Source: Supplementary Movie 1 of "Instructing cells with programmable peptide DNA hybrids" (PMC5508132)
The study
The authors attach short peptides to glass through pairs of complementary DNA strands, so that a peptide signal can be shown to cells or taken away, and test how cultured cells behave on these surfaces. The glass is first coated with alginate, a polymer chosen because it resists cell adhesion. RGDS is a short peptide derived from fibronectin, a matrix protein that cells bind through integrins.

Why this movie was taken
It follows live NIH-3T3 mouse embryonic fibroblasts on a surface carrying RGDS; a companion movie films the same cell type on alginate alone. Single panel, phase contrast, no fluorescent marker, 40× lens, at 37 °C with 5% CO2. The label RGDS names the surface. One frame every 3 min; the printed clock (read as hours:minutes) runs from 00:30 to 05:57. It probably counts from plating, but this is not stated. Printed scale bar 10 µm. No signal removal is mentioned for this movie.

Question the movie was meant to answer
How do the shape, area and position of individual fibroblasts on the RGDS surface behave over these hours?

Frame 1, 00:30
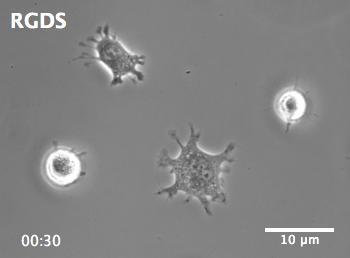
These fibroblasts are deciding how firmly to hold a surface whose intended adhesive cue is RGDS. Alginate resists attachment, so grip should depend on integrins binding the peptide, though serum or cell-secreted fibronectin could contribute. In fibroblasts generally, bound integrins cluster and connect through talin and vinculin to actin; actin polymerisation pushes the edge outward, while myosin II pulls on the anchored sites. The balance sets spread area, shape and, if one side dominates, migration. The movie tests whether this short peptide supports that sequence over hours.

At 00:30 the four cells are at different stages. Two remain round and tall, hence their bright phase halos, but already extend a few short, thin processes that probably probe for ligand. A third has flattened partly, with finger-like projections along one end and blunter arms at the other. The fourth is flattest, its granular cytoplasm drawn into a many-armed star. Its inward-curving edges between arms suggest cortical tension between discrete anchorages, although adhesions and actin are unlabelled. Neither spread cell has a clear single leading edge. The printed scale makes the round cells only about 5 µm wide, oddly small for 3T3 cells, so relative areas are safer. Differences in attachment time could explain the mixture.

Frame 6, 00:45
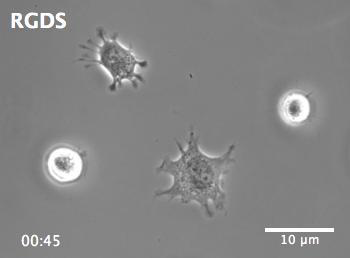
The fibroblasts are probing the surface faster than they are gaining area, so protrusions are made and lost within minutes. The round cell nearest the star-shaped cell's left side loses its short processes within the first 3 min and shows only a small new projection by 00:42. The other round cell briefly thickens its lower process, withdraws it, and extends a short one on the opposite side. Both stay tall and bright, so these contacts probably failed to mature into load-bearing adhesions; too few engaged integrins or simply an early stage of attachment would look alike.

The partly flattened cell keeps its fine fingers at one end while its blunt arms reshape into club-tipped ones, with no clear gain in area. The star-shaped cell holds most of its arm tips in place while one upper arm shortens and its lower edge changes shape. Those lasting tips support the earlier idea of discrete anchorages. With traction probably balanced across them, it does not migrate.

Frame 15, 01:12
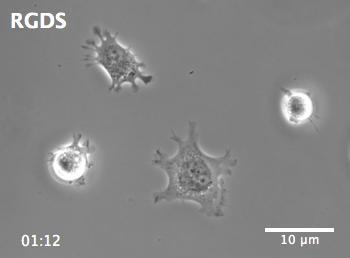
The round fibroblast beside the star-shaped cell is moving from probing to early spreading. Its single small projection becomes a cluster on the same side by about 01:00, and by 01:12 forked, flattened processes reach out there and short ones surround much of its base. Its still-bright body means the cell centre remains tall. Contacts are probably now lasting long enough for actin to build on them, which favours an early stage of attachment over an inability to engage the surface. The other round cell lags, keeping a thin process on one side and adding a short one opposite.

The star-shaped cell flattens and broadens modestly: its lower projections give way to a sheet with one smooth, inward-curving edge, and its nucleus with dark nucleoli stands out more clearly. Actin-driven membrane probably fills the gaps between anchorages. The partly flattened cell lengthens slightly as one broad, club-tipped arm comes to dominate the end opposite its fingers. Neither spread cell travels, so spreading still outweighs migration.

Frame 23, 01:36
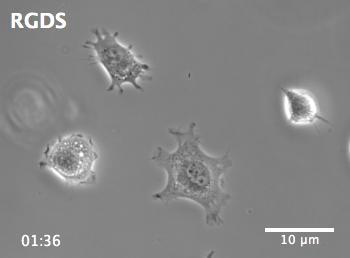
The round fibroblast beside the star-shaped cell now commits to spreading. Its forked processes give way to a nearly continuous thin rim by 01:21-01:24. The body then lowers into this wider footprint: its halo fades, most clearly by 01:33, and granules and vesicles become visible. Short projections still ring the edge, so adhesion is probably forming around most of the perimeter, with actin pushing outward in many directions rather than along one front. The bright lower-left edge suggests that side remains steeper.

The other round fibroblast takes a different route. Its upper process widens into a tapered cone while a thin one persists opposite, and the body is drawn into a teardrop. Two lasting contacts probably now bear tension, although the bright body remains tall.

The partly flattened cell's club-tipped arm did not stay dominant: neighbouring arms take turns enlarging, and all are short by 01:36. The star-shaped cell remodels its arms, lengthening the lower one, with little displacement of its nucleus.

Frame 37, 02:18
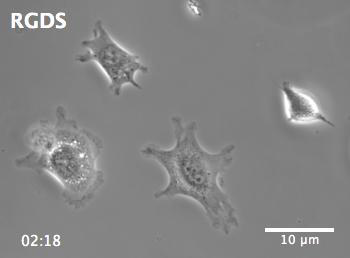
The late-spreading fibroblast beside the star-shaped cell turns its narrow rim into a broad, thin lamella, doubling its footprint between 01:36 and 02:18. Sheet extends from most of the perimeter, with tapered arms at its left and top, while granules stay clustered around the tall centre. Actin is probably pushing outward on newly engaged adhesions. The bright, straight lower-left edge lags, perhaps because contractile cortex spans two anchorages there.

A small rounded body lies against this cell by 01:39, probably settled from the medium, since out-of-focus rings lay nearby at 01:36. By 01:51 it overlaps the cell and later flattens into a granular lobe, which is included in the doubled footprint; it may be a small cell or fragment, and fusion, engulfment and simple overlap look alike here.

The teardrop cell becomes bipolar as its opposite process thickens, supporting two load-bearing contacts. The partly flattened cell exchanges many fine fingers for fewer, longer arms without gaining area, and the star-shaped cell lengthens its left and lower arms and gains about a fifth in area. Neither travels appreciably, consistent with consolidated, balanced traction.

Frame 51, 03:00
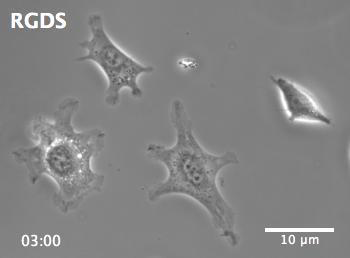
The late-spreading fibroblast switches from spreading all round to pulling between selected anchorages. Its broad rim breaks into lobes, the edge facing the star-shaped cell bows inward by 02:33-02:39, and several wide arms remain by 03:00. Myosin-driven tension probably draws in the membrane where adhesions are sparse, while actin keeps extending the anchored arms. The nucleus and its dark nucleoli become clearer as the cell centre thins. The granular lobe now blends into the outline, which still doesn't distinguish fusion from overlap.

The star-shaped cell begins to elongate. Its paired upper arms give way to one, which lengthens mainly after 02:54, opposite a lengthening lower arm, while the nucleus hardly moves. Extension at both ends probably stretches the cell without giving it a front and rear.

The partly flattened cell thins and broadens its upper arm. The bipolar cell lengthens and lowers, but its bright flanks and persistent third corner suggest taut cortex between anchorages. All four reshape more than they migrate.

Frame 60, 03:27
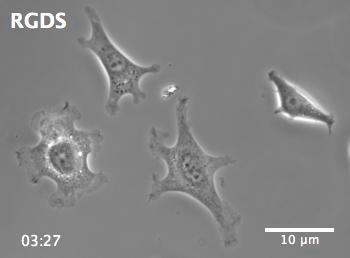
The fibroblasts now mostly renew the tips of established arms, as expected if long-lived adhesions carry nearly balanced tension. The exception is the partly flattened cell: it elongates clearly, extending both ends and losing its fine side fingers to one blunt projection, and its nucleus creeps toward the lower arms by about a quarter of its own length. Traction there is probably beginning to favour one side.

The star-shaped cell's nucleus hardly moves and its elongation stalls: its lower arm narrows to a spike by 03:12, then fans out again by 03:24, so actin protrusion probably resumes around a surviving anchorage. Its upper tip repeatedly forks and bends. A small refractile body, already drifting this way since it came into view at 02:09, approaches that tip. A faint thread lies between them at 03:06-03:09, but the body was moving about as fast before it appeared, so a filopodium need not be pulling. The body slows beside the tip from 03:15.

The bipolar cell lowers further: its nucleus becomes visible, its third corner grows a thin process after 03:09, and one end gains a spike by 03:27. Its flanks still stand tall. The late-spreading cell reshapes its lobes with little area gain, suggesting protrusion and retraction nearly balance.

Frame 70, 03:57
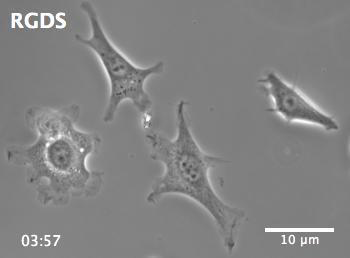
The fibroblasts keep trading area between arms. Most nuclei stay almost in place, but the partly flattened cell's continues toward its lower arms, by about another quarter of its length, so its traction imbalance is persisting. The star-shaped cell's right arm thins to a needle by 03:57, probably because contraction draws in membrane around a surviving anchorage. Its lower arm again narrows to a dark tip but keeps a thin side fringe.

The late-spreading cell lengthens its left arm as its lower-right lobe draws back, a redistribution too small to establish a migrating front. Its granular lobe again looks like a rounded compartment, which weakens complete fusion but leaves overlap or engulfment possible.

The bipolar cell broadens and its upper flank halo dims, so it is still flattening. It loses its end spike by 03:36, while fine fingers appear at the opposite end by 03:48, probably renewed probing there.

The small refractile body leaves the star-shaped cell, so any tether was not lasting. It reaches the partly flattened cell's lower arm by 03:36, separates slightly, then sits at that arm's lengthened tip at 03:57; transient adhesion or drift could explain this.

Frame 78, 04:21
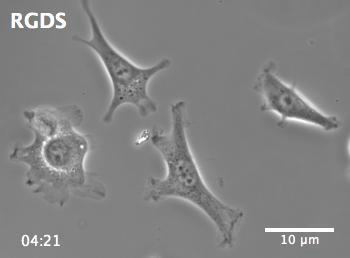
The star-shaped fibroblast releases one of its oldest anchorages and rebalances around the others. Its right arm, present since 00:30 and thinned to a needle by 03:57, collapses by about 04:03 and leaves a smooth flank. A faint thread stays outside the withdrawn edge to 04:21 with its outer end fixed, as expected of a retraction fibre still held by the surface. The nucleus then sits about a third of its length farther toward the lower arm, as expected when opposing traction is lost. The upper tip broadens into a small fan and the lower arm now ends in a concave edge between two dark corners, so actin probably keeps renewing membrane at the established ends.

The partly flattened cell's nucleus keeps creeping the same way. The bipolar cell changes its probing: fine fingers at its upper end give way to a thin, ruffled sheet from about 04:09. This could be early polarisation, but the body barely moves.

The late-spreading cell loses its right lobe by 04:21 while a thin tongue extends below it, again trading area between lobes.

The small refractile body passes from the partly flattened cell's arm to the star-shaped cell's upper-left arm; brief adhesion and drift remain indistinguishable.

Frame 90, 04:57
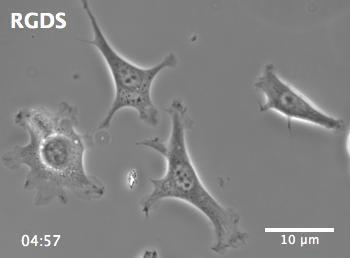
The fibroblasts still turn over protrusions faster than they travel, but the partly flattened cell is now clearly translocating, slowly. Its upper side process thins to a faint thread while one lower arm extends as a broad, pale sheet, and its nucleus advances by nearly half its own length. This continues a nearly straight creep that began around 02:40 and by now exceeds one nuclear length. Weakening grip above and fresh actin protrusion below probably tip the traction balance, although the cell still has several arms rather than one broad front.

The star-shaped cell's upper-left arm sharpens into a thin process by 04:39, after the small refractile body leaves, and its lower-left arm tapers to a dark tip, as expected when contraction narrows membrane around surviving anchorages. Its lower end refills with a ruffled fan. The body then passes close to the lower-left arm without staying, which favours drift over lasting adhesion.

The late-spreading cell narrows its lower-right tongue into a dark-tipped arm and broadens its left arm late. The bipolar cell's ruffled sheet gives way to pointed corners, weakening the idea of early polarisation.

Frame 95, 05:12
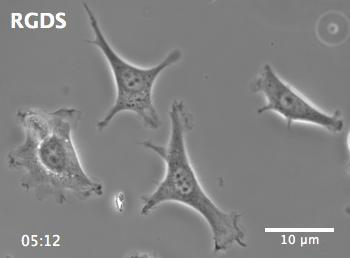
The late-spreading fibroblast pulls one edge taut while its lobes continue to probe. The kinked margin facing the star-shaped cell straightens by 05:03 between the upper lobe and the lower-right arm, as expected if contractile actin, perhaps a bundle, spans two holding anchorages. The bright rim around the nucleus fades on that side, so the cell centre is probably thinning there. The upper lobe spreads a very thin sheet by 05:06-05:09, which shrinks to a dark, folded edge by 05:12. Actin probably pushed it out faster than adhesions could secure it, so it ruffled back. The lower-right tip also ruffles repeatedly but stays in place. The granular lobe remains a distinct compartment.

The partly flattened cell's slow translocation continues: its nucleus moves on toward the lower arms by about a fifth of its length in 15 min, at least as fast as before. The star-shaped cell's nucleus also creeps slightly toward its lower arms, while its lower fan is reshaped into dark corners and its upper-left process shortens slightly. The bipolar cell's flank process shrinks to a stub.

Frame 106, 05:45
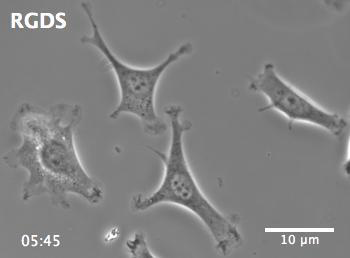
The partly flattened fibroblast keeps translocating as it swaps one arm for others. Its lower-left arm shortens from about 05:18 to 05:36, while its upper-right arm lengthens and its lower-right lobe broadens toward the star-shaped cell. The nucleus moves to that side by about a third of its own length, so traction is probably tipping toward the growing arms. Faint streaks appear beside its upper flank at 05:42 and its left flank at 05:45; neither stays put, so drifting material is likelier than retraction fibres. The lobe nearly reaches its neighbour's upper arm, but contact is not resolved.

The star-shaped cell's nucleus advances about a quarter of its length toward the lower arms. Its lower-left arm folds up dark ruffles, then flattens into a blunt fan, as if some protrusion is finally being secured. Its upper-left process thins to a thread, suggesting failing grip. A fifth cell now pushes its ruffling front into view below that lower-left arm and advances toward it, showing a more directed protrusion than the four cells followed so far.

The late-spreading cell spreads thin sheets from both upper lobes, and the granular lobe's boundary blurs, reopening partial merging or flattening. The bipolar cell barely changes.

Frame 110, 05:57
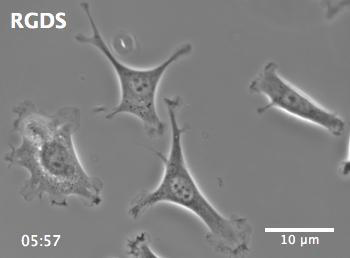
The fibroblasts end the movie well spread and still turning over their edges. The star-shaped cell widens its lower-right end into a thin, ruffled fan by 05:57, while its upper tip narrows and forks. Its lower-left arm folds up dark ruffles at 05:48, then extends its tip, so actin is probably renewing membrane around anchorages that hold. The gap to the fifth cell's ruffling front below is now less than a nuclear length, without contact. The star-shaped cell's flank thread persists, so the failing grip I suggested has not yet led to release.

The late-spreading cell repeatedly folds and re-extends thin sheets at its upper and lower edges, and its granular lobe again looks bounded, weakening full merging. The partly flattened cell's lower-right lobe shrinks to a darker, ragged tip, while its nucleus edges on slightly, consistent with its slow creep.

Over the hours, all four cells gained spread area. The late-spreading and bipolar cells changed shape far more than position, but the star-shaped cell's nucleus ended about one nuclear length away and the partly flattened cell's about two. That fits adhesion firm enough for spreading and slow translocation on RGDS, but attributing it to the peptide requires the alginate-only comparison.

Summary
Spreading fibroblasts probably grip through integrins, push their edges out with actin and pull on anchorages with myosin; none of these molecules is labelled. At 00:30 two cells were round and two partly spread, and early protrusions came and went within minutes. The round cell beside the star-shaped cell spread around most of its perimeter from about 01:12, became a broad lamella by 02:18, and split into lobes by 03:00. The other round cell stretched between two contacts from 01:36 and slowly flattened, while keeping tall flanks. The star-shaped cell elongated around 03:00, then lost its long-standing right arm by about 04:03, leaving a thin fibre. The partly flattened cell lengthened by 03:27 and later became a thin, four-armed cell.

Edges kept ruffling to 05:57. From about 02:40 the partly flattened cell's nucleus crept along a nearly straight path at a steady rate, about 0.6 nuclear lengths per hour, ending roughly two lengths away. The star-shaped cell's nucleus ended about one length away, moving mainly after 03:57. A fifth cell's ruffling front entered late.

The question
All four fibroblasts stayed attached and enlarged their footprint. Outlines at 00:30 and 05:57 give roughly fourfold for the late-spreading cell (with its granular lobe), threefold for the bipolar cell, nearly twofold for the partly flattened cell (its top arm leaves the view), and 1.4-fold for the star-shaped cell. Shapes became lobed, bipolar or many-armed, with constant protrusion and retraction. Two cells barely changed position; the other two translocated slowly without one broad front.

In the companion alginate movie, at the same printed scale and nearly the same hours, two cells were attached and elongated from the start, kept nearly constant, smaller footprints, and moved about three and four nuclear lengths. RGDS therefore goes with wider spreading and less travel here, but those two cells started differently, and a lower-magnification alginate movie also shows round cells flattening. So RGDS is not needed for all spreading; serum or secreted matrix could contribute, and many more cells are needed. The printed scale is doubtful: round cells measure about 5 µm here but about 17 µm in the lower-magnification movies.

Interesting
1. Two initially round cells spread differently, one all round (01:36–02:18), the other between two contacts (01:36–03:27). Isotropic and anisotropic spreading are both known in fibroblasts (PMC6310885); local ligand density or cell state could decide between them. The difference is clear, its cause unknown. Test with fluorescent RGDS, paxillin and actin reporters, and many cells.

2. A small rounded body met the spreading cell by 01:39 and persisted as a granular lobe, still bounded at 05:57. It may be an overlapping small cell or fragment, or engulfed material. Association is likely; the mechanism is uncertain. Test with membrane and nuclear dyes, confocal sections and differently labelled populations.

3. The partly flattened cell's nucleus moved toward the star-shaped cell mainly after 03:00, shortening their nuclear separation by about a quarter over the movie. This could reflect a local cue or chance. The approach is visible and persistent, but attraction is a weak guess. Test by tracking many pairs against random-walk models and isolated cells, including under medium flow.

